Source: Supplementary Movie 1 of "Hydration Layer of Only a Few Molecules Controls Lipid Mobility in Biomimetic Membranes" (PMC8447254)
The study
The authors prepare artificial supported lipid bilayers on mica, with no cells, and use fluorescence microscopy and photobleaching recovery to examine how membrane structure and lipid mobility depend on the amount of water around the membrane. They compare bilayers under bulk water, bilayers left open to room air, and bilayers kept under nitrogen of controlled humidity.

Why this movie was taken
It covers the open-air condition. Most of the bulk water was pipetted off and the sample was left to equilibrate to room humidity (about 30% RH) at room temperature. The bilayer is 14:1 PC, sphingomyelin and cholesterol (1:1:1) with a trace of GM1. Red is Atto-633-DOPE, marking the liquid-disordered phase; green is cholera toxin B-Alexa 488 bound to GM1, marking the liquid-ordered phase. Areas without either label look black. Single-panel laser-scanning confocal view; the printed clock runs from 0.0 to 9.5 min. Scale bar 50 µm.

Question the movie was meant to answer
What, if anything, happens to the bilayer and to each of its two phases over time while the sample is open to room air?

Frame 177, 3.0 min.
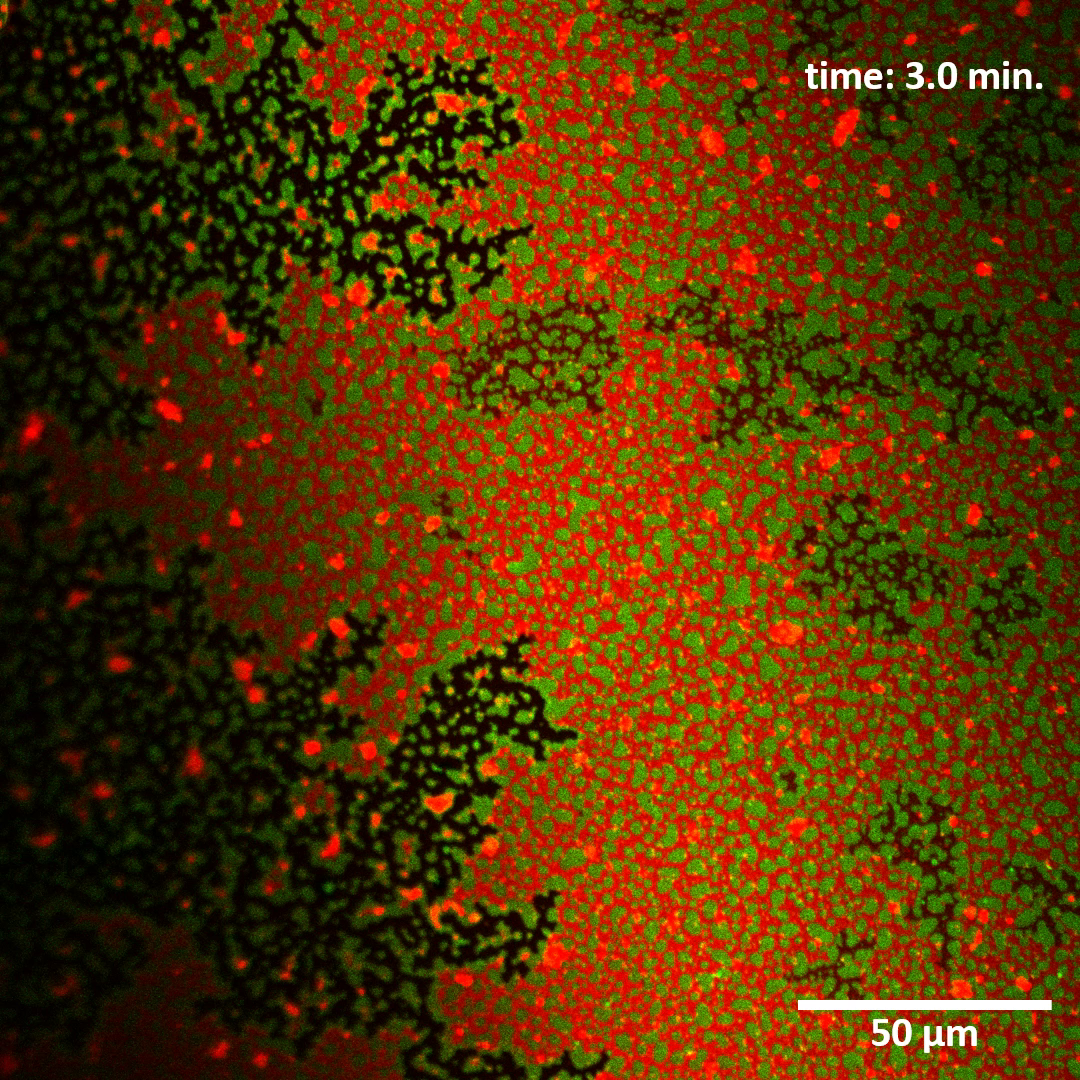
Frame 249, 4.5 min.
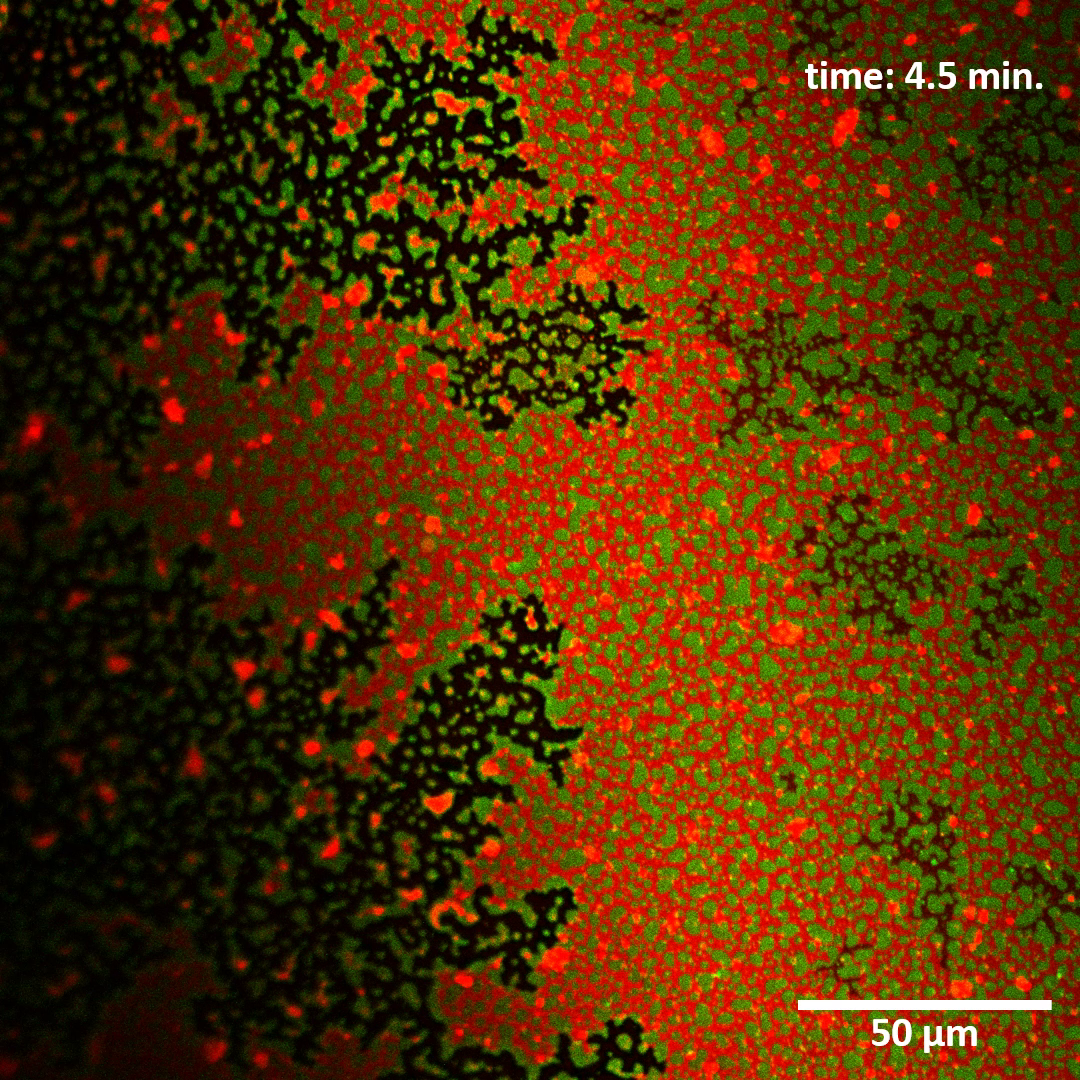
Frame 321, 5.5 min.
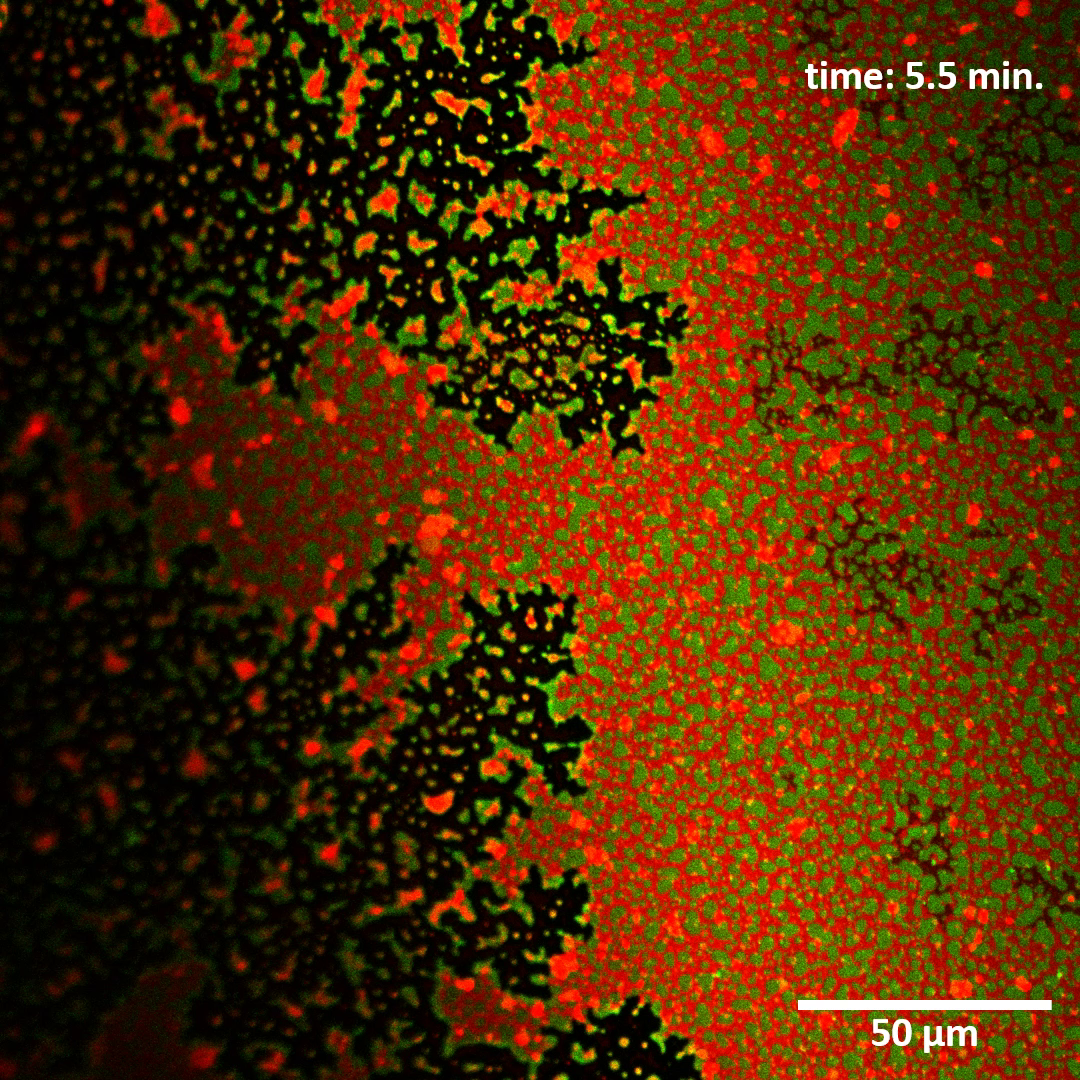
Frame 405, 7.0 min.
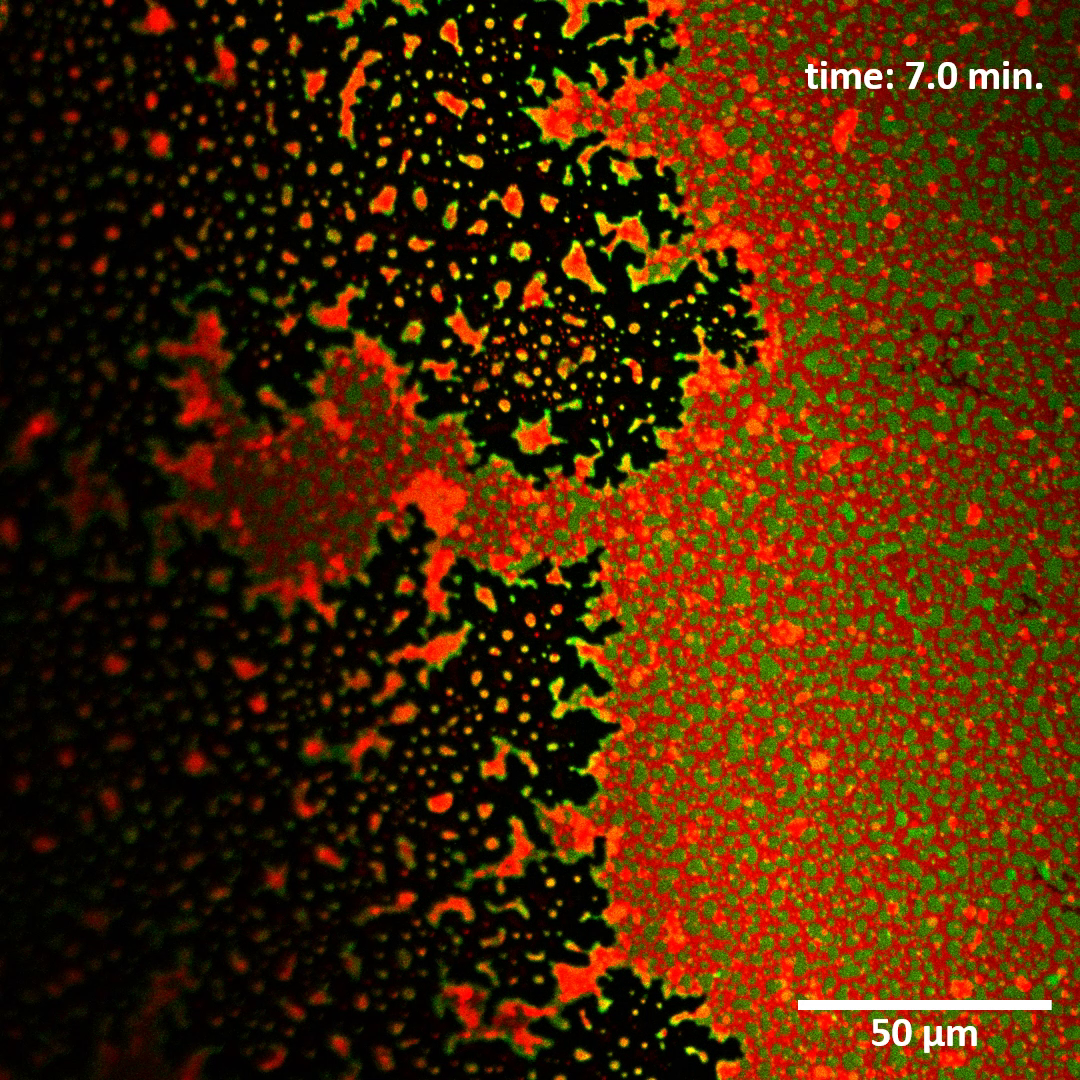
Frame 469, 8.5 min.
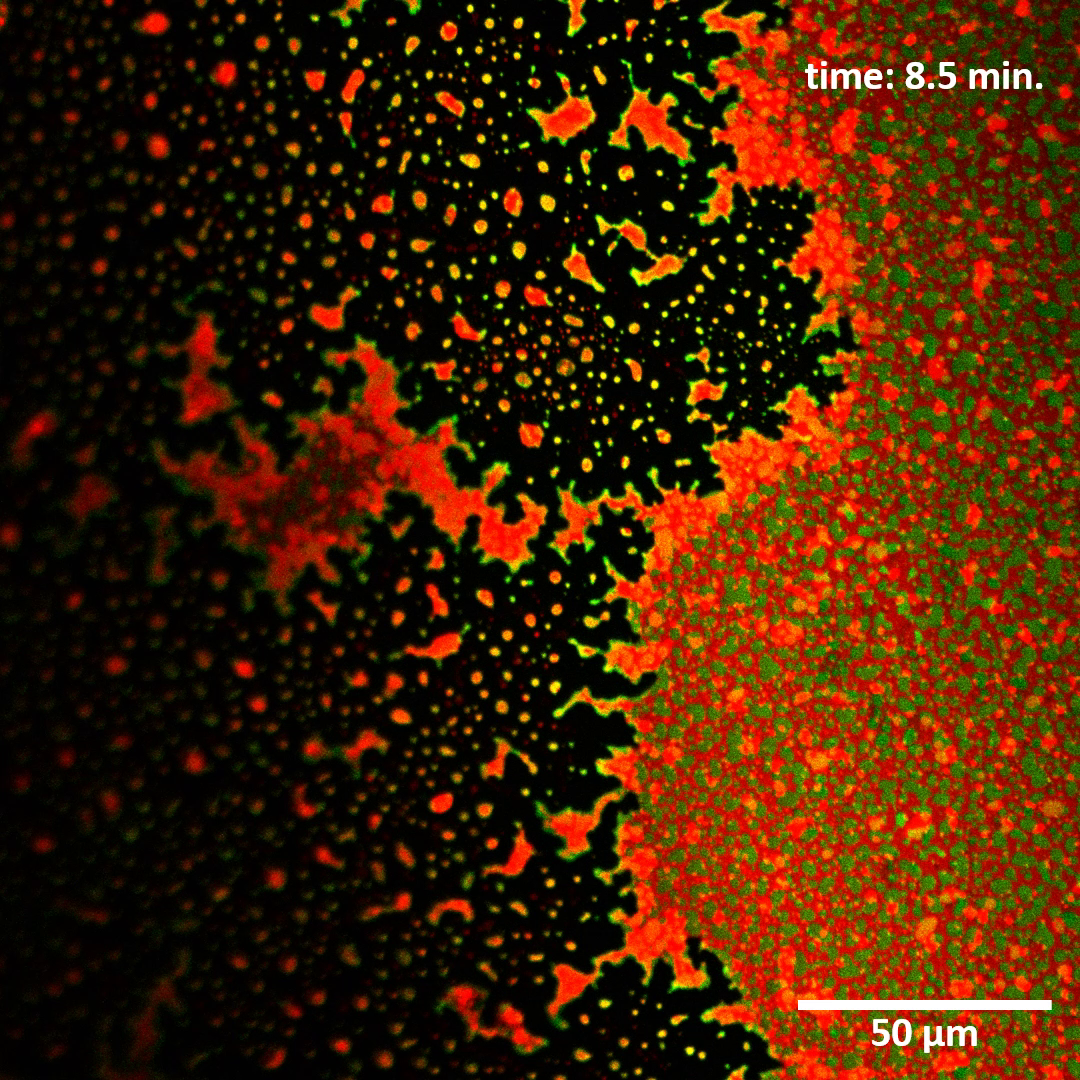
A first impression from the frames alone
A field-wide switch at about 4.5-6.0 min: stranded ordered islands contract together while distant defects heal faster. Ordered islands kept their outlines for minutes after the front passed, then rounded up in step in ground emptied before the movie and in the patch captured about a minute earlier. The remaining defects ahead then close quickly, between about 5.5 and 7.0 min. Time since local exposure cannot explain a shared onset. Inference: a field-wide variable crossed a threshold, such as thickness of a residual water film, salt concentration or dehydration-shifted ordered-phase cohesion. The 0.5 min sampling limits how exact the synchrony is.

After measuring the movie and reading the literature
Stranded membrane islands begin shrinking nearly together
In one movie of an artificial membrane drying in air, ordered islands left stranded at different times shrank only slowly until about 4.5 minutes on the clock, when most began shrinking much faster within about a minute of each other, and six gaps in the intact sheet ahead began to close at about the same time.

What cannot be tested comes first: there is one movie, no second sample, no record of water film, salt or humidity, and no unscanned area. What follows is a timing result for this movie.

As the phase-separated bilayer dries in room air, a front strips away the red disordered phase and leaves green ordered islands on mica. The reader proposed that islands stranded at different times then contract together. The file holds 18 real images about 0.5 min apart. In 8 of 8 exposure cohorts, loss of island area steepens at images 7.4-8.4, near 4.5 min, though for the two youngest the fit leaves little choice. The stronger test compares ground at equal age: ground exposed early loses 0.009-0.016 of its area per image soon after exposure, ground exposed after the switch 0.077-0.100. Local age alone cannot give that.

The onset is clustered, not exact. The knee falls within one image of the same time in 45 of 57 tiles; six old tiles turn earlier, two later, three show none. Of 239 tracked islands, 182 shrink more than twice as fast afterwards, and 182 cross the 85% mark within three images; 63 cross before 5.0 min, and islands shrank slowly all along. Islands become rounder and redder.

Ahead of the front, 6 of 6 gaps stay flat and then close from the same time at two thresholds; at a stricter threshold 4 of 6 shrink early without accelerating, partly because gap interiors brighten. The gap half of the claim is therefore weaker. The reader dated it about a minute late.

Intact membrane shows no step in domain area or pattern, nor do drift, sharpness or brightness. The front quickens far less than the islands, so a hidden longer interval does not explain it; the splice comes later.

The best reading is that a condition shared by the field let free edges move: islands round, holes close. An evaporating film, or salt concentrating in it, is the natural candidate but was not measured. Light dose and an outside disturbance remain open, as does a ramp or fast wave instead of a switch.

The paper reports ordered domains outlasting the disordered phase and shrinking within minutes, and Fig. S1, apparently this movie, prints before and after. Figs 1, 2, 5 and S1-S3, opened as images, show no exposure-age comparison, common onset or gap closure. Searches found none either. The deciding experiment is film-thickness interference beside an unscanned field.

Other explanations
1. Fixed local delay after exposure (natural reading of the paper's 'shortly after'). For: ordered islands outlast the disordered phase. Against: at equal age, loss differs 5-10 fold before and after the switch. About 4% as sole cause.
2. Accumulated light dose, shared by the scanned field. For: no unscanned area is shown. Knee time against local green brightness gives r = 0.12 (old tiles), -0.40 (middle tiles) and -0.75 (youngest, only 4 tiles): the last two have the sign dose would give, though exposure age and place are confounded with brightness. Not excluded, about 15%.
3. Outside disturbance (draught, humidity change): would also be field-wide, not excluded, about 10%. A longer hidden frame interval: front would speed up equally and does not; about 3%.
4. Focus, illumination or threshold artefact. Against: no step in drift, sharpness or brightness; intact-sheet control flat; islands agree at three thresholds and without a threshold. For: gap onset fails at threshold 0.4 in 4 of 6. About 2% for islands, 15% for the sharpness of the gap onset.
5. Mechanical release on capture of the central patch (k7, one image earlier), or lipid crowded ahead of the front refilling gaps. Against: islands on cleared ground at the far left share the switch. May contribute to gaps, about 15% there.
6. A fast wave, or a gradual ramp over about a minute, rather than a switch: not separable at this sampling; six of 40 oldest tiles turn one to two images early.

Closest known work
Nearest: PMC8447254 (source; passages read): same movie; reports the disordered phase leaving first and ordered domains shrinking within minutes. What is left as new: shrinkage rate set by clock time and not local age, and gaps ahead closing at about the same time. PMC11056968 (passages opened): same group and membrane system, controlled dehydration; line tension between phases falls from about 7 to 2 pN with water loss and perimeters do not change notably; no delamination, and that tension is not the free-edge tension of bare islands. PMC8752642 (passages opened): bilayers without sucrose are severely damaged by drying and rewetting; endpoints only. PMC8301980 (passages opened): hydration sensing, no air-exposure time course in the passages returned. PMC9097520 (abstract seen in search only): patch-edge stability under water. Eight searches found no common-onset contraction; they cover titles and abstracts of open papers, so absence is weak evidence.

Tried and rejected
First exposure map too permissive, replaced by a strict rule. First gap script printed nothing, rerun. Total green intensity not used as lipid loss, because bleaching, left dimming and hydration-dependent dye brightness (Fig. S8 legend) all lower it. The intended control box held a gap and became the sixth gap; a clean intact-sheet control was then run. My earlier wording that all islands began 'within the same half-minute' was dropped after the island count (182 of 239 within three images). The earlier statement that only D3-D5 decline early at threshold 0.4 was wrong: 4 of 6 (D1, D3, D5, D6) do so without acceleration. The twofold tile test cannot be applied to the 5 youngest tiles.

